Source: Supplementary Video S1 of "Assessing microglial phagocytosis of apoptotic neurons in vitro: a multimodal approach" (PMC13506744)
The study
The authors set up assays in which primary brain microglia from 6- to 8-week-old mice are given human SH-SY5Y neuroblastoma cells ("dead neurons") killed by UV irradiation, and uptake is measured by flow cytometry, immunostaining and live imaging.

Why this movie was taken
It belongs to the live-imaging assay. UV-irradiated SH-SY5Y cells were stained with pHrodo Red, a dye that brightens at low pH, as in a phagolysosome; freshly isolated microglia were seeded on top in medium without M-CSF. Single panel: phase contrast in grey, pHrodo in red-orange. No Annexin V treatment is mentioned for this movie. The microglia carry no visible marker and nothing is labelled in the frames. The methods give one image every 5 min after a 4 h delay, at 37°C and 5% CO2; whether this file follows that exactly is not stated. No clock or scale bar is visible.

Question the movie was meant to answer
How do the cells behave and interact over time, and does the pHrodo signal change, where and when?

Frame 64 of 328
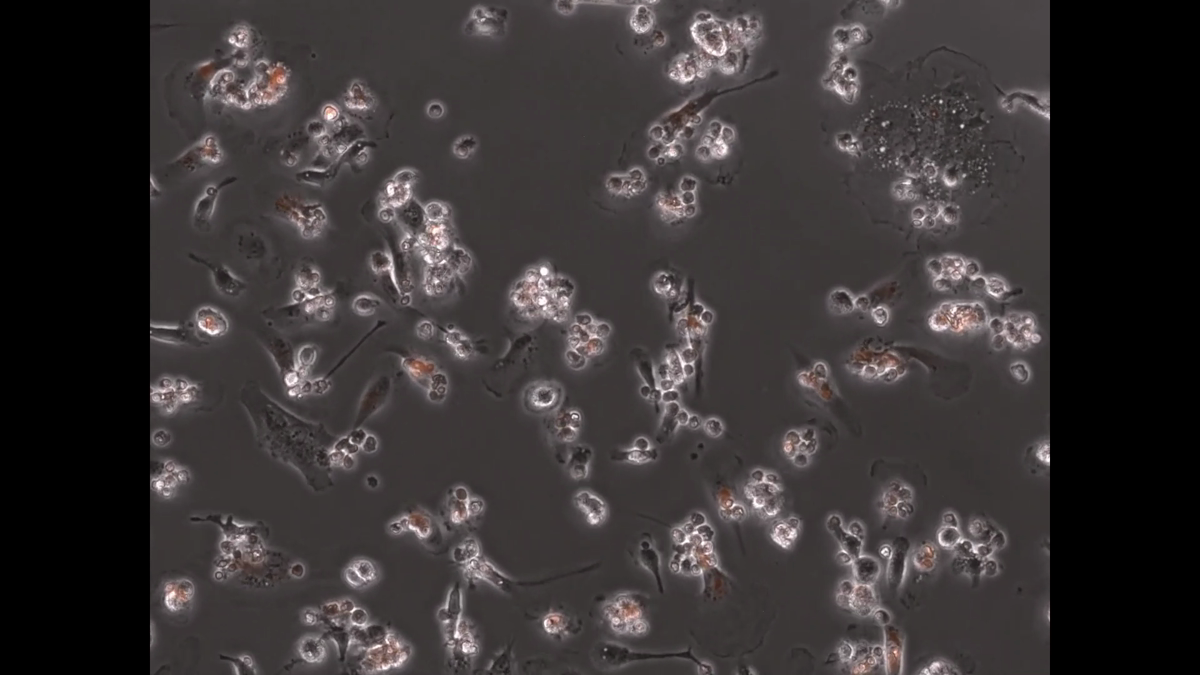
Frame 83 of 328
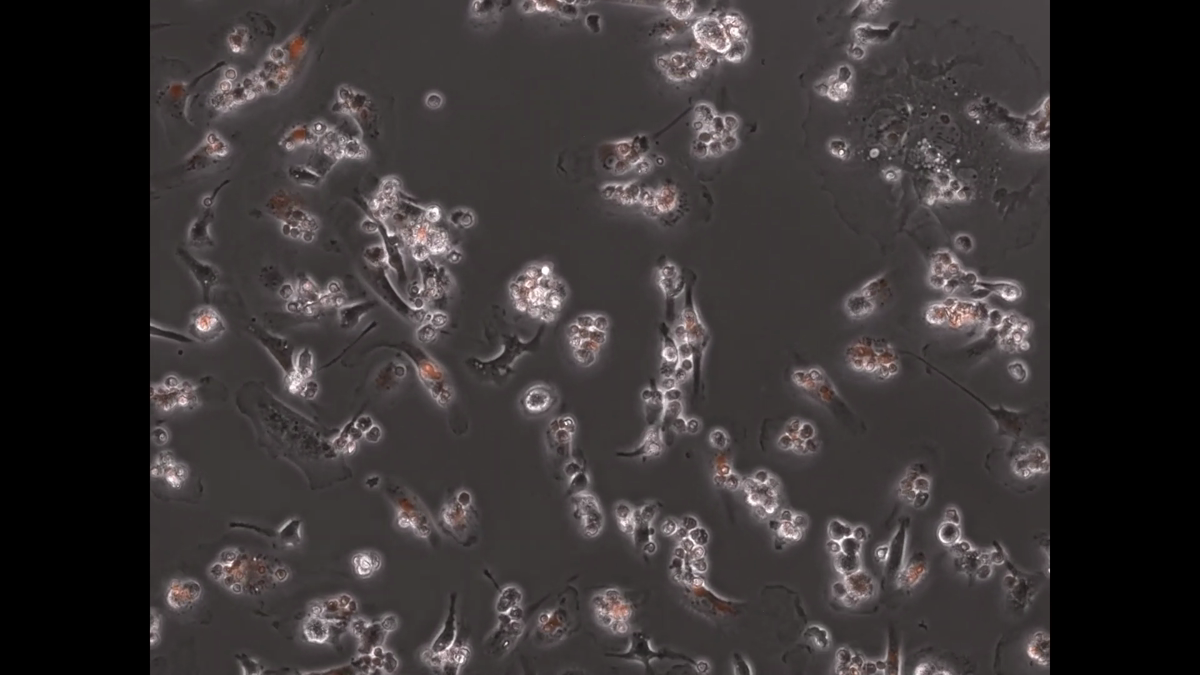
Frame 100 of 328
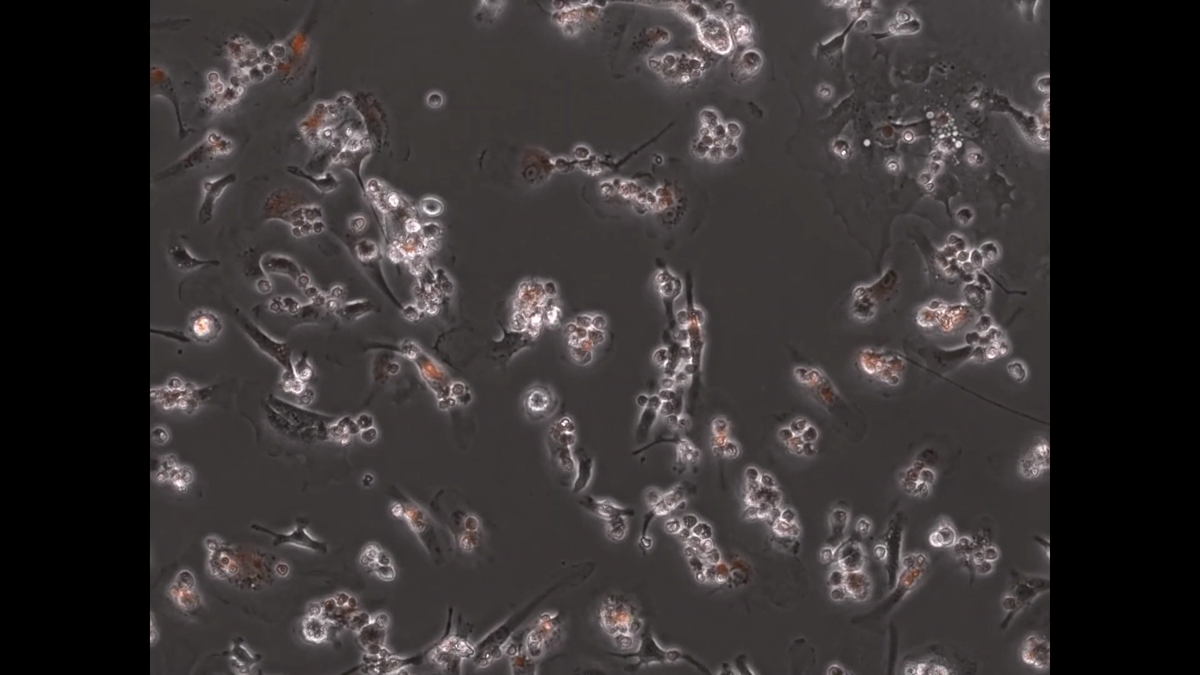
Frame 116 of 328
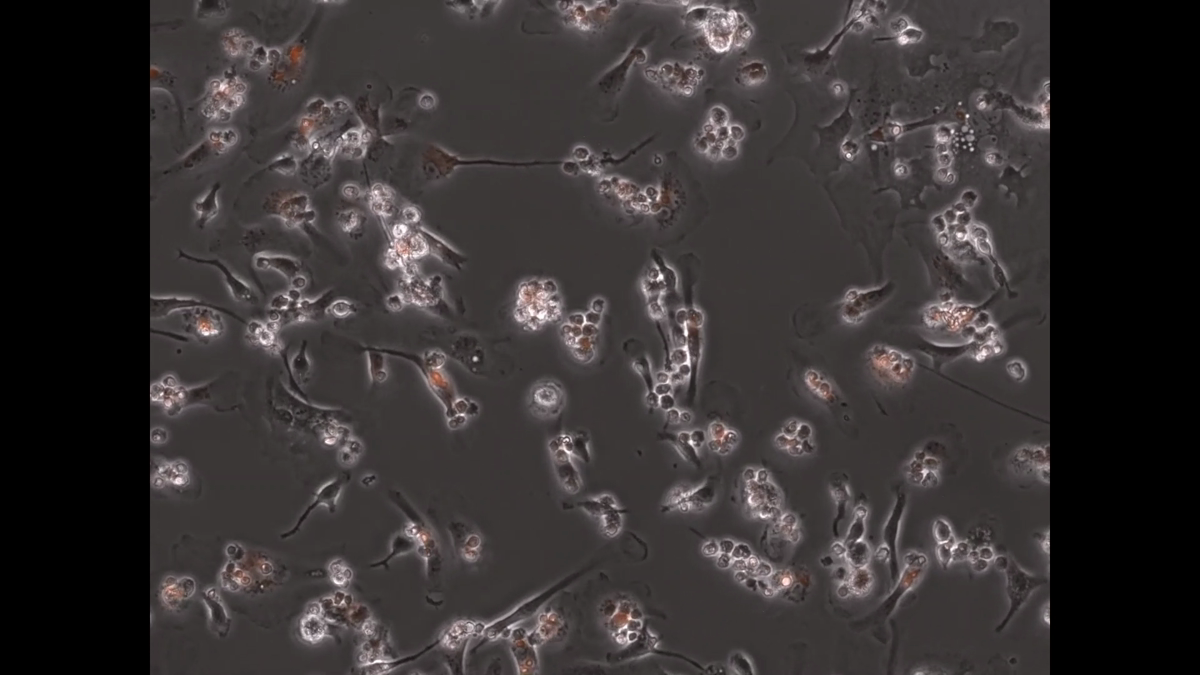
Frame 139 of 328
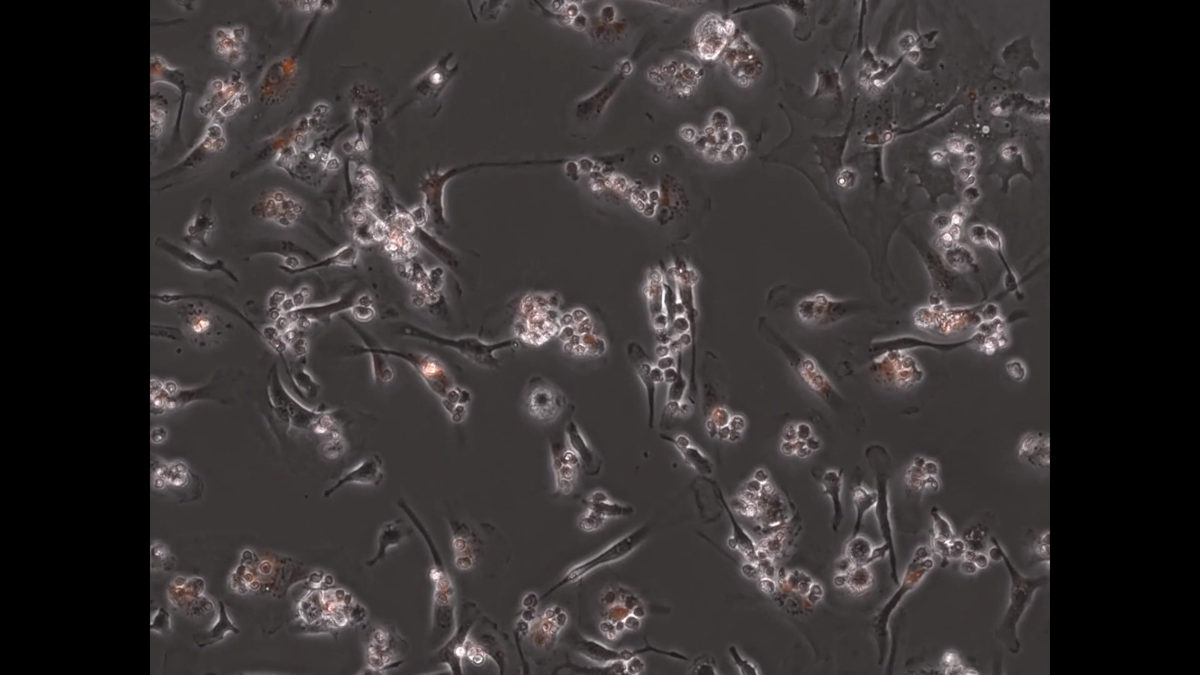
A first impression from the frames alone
One cell keeps acidified cargo in its body while bodies attached to its end stay dim for about 100 frames. In the frames, strong pHrodo stays in the middle of this cell while two to four round bodies sit at its lower end and remain dim. The cell can therefore apparently acidify cargo and still not acidify prey it is touching. This is a within-cell comparison, so a failed or absent phagocyte cannot explain it. Possible explanations are saturated uptake capacity, a local lack of recognition signals, enclosed but immature phagosomes, or bodies that never held enough dye. The cell may also be two overlapping cells.

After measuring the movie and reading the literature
Microglia full of acid cargo carries undigested corpses
One microglia-like cell keeps a bright, acidified store of eaten material in its body while dead-cell-like bodies stuck to its end stay almost dark for over 100 frames, most simply because they are attached but not swallowed.

The deciding tests cannot be run: there is no membrane label, no z-stack and no constant prey dye, so whether the dim bodies are outside the cell, or stained at all, is inferred.

What is seen is that a microglia-like cell full of acid, glowing cargo can have dead-cell-like bodies stuck to it that hardly glow. The target becomes red early: its summed red goes from 6,061 at frame 11 to 17,767 at frame 41, then stays between about 15,400 and 21,100 in sampled frames. Over frames 64-169 the core reads 59-90 units of red excess, while 2 of 2 bodies followed throughout read 2.6-11.4 and 2.9-6.6. Shifting the points by 2 px does not change this. Beside the core the signal is about 0, and an isolated body reads about -0.6. Two corrections apply: the group of bodies changes, and the core's whitening at frames 133-145 is another body lying over it with clipped red.

The same look is clear in 4 of 16 red sites viewed, target included; two lack it and ten are mixed or crowded. It is therefore one of several outcomes, not a rule.

The ordinary reading is attachment without engulfment, about 70% for the target. The bodies hang beyond its tip and keep their outlines at frames 113-131. In a neighbour, a body looks red at frames 122-139, but when the phagocyte slides off the red goes with it.

Some measurements speak against a lasting refusal. A third body rises from 8-14 to 16-20 when drawn alongside, one small body later reaches 12-15, and at another bipolar cell one of two dim end bodies sits bright on the red cargo by frames 160-185. Overlap and slow uptake both fit. The finding says a within-cell comparison excludes a failed phagocyte. It does, but not poorly stained prey, since the display minimum was set so that baseline pHrodo is barely visible. Cause and mechanism are untested.

The nearest paper is the source. Its Fig. 6c legend names dead neurons attached but not engulfed, and Supp. Fig. 7a shows an orange patch beside dim bodies; images of Fig. 5 and 6 could not be opened. Zebrafish microglia eat one corpse at a time, and overloaded fly macrophages show satiety. What remains is a time course in one cell, plus a practical point: the paper's fixed-cell assay counts contact as phagocytosis, so such bodies would be scored as eaten. The other two movies have no pHrodo.

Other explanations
- Enclosed but not yet acid phagosomes, or slow partial uptake: about 15%. For: late gain in L and S1 and the site #8 body. Against: bodies outside the outline at frames 113-131; in Drosophila maximal corpse acidification takes about 25 min (PMC7612538), far shorter than this delay if frames are 5 min. The gain may also be overlap.
- Bodies with too little dye, as the sole cause: about 10%, untestable here. No constant dye, and the display minimum was set so that baseline pHrodo is 'barely visible'. This is one of the finding's own refutation conditions and stays open.
- Two overlapping cells, one red and one holding the bodies: about 5%. Core and tail share one tapered outline and move together, frames 64-169, but there is no membrane label.
- Saturated uptake is a reason for non-engulfment, not a rival. Flat summed red after frame 41 fits it, but also digestion balancing uptake, bleaching, dye loss or clipping; field red area falls from 3,936 px (frame 64) to about 2,100-2,600 late.
- Compression or clipping artefact: rejected for the core-tail contrast, accepted for the dip at frames 133-145.

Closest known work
- PMC13506744 (source, opened): nearest. Same: the attached, non-engulfed class, and a Supp. Fig. 7a still with the pattern. Left as new: only the frame-by-frame contrast of red core and dim bodies in one cell.
- PMC9674339 (opened, passages). Same: microglia touch several apoptotic neurons but engulf one at a time; about 40% of cups abort. Differs: zebrafish in vivo, centrosome mechanism not visible here.
- PMC7612538 (opened, passages). Same: uptake and acidification separable; high corpse burden reduces uptake of necrotic debris ('phagocytic satiety'). Differs: Drosophila in vivo; those macrophages took further corpses before acidifying earlier ones.
- PMC6286334 (opened, passages). Same: states that some assays such as FACS cannot separate surface-bound from engulfed targets, and that pHrodo helps. Differs: macrophage lines with Jurkat cells.

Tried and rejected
- Isotropic blur as the source of tail signal: rejected, side directions read about 0. Thin red cytoplasm under the bodies is not excluded.
- Misplaced hand points: rejected, the contrast survives 2-px shifts.
- Real core loss at frames 133-145: rejected, clipping under a bright body.
- New uptake at 130-155 raising total red: no clear rise (17,914 at 130; 17,576 at 155; 21,068 at 169; 18,891 at 180), but clipping weakens this test.
- Contact acidification at site #4: rejected, the red left with the phagocyte.
- A field-wide rule: rejected, clear in only 4 of 16 viewed sites.
- Tracking bodies past about frame 229: not trusted, crowding.

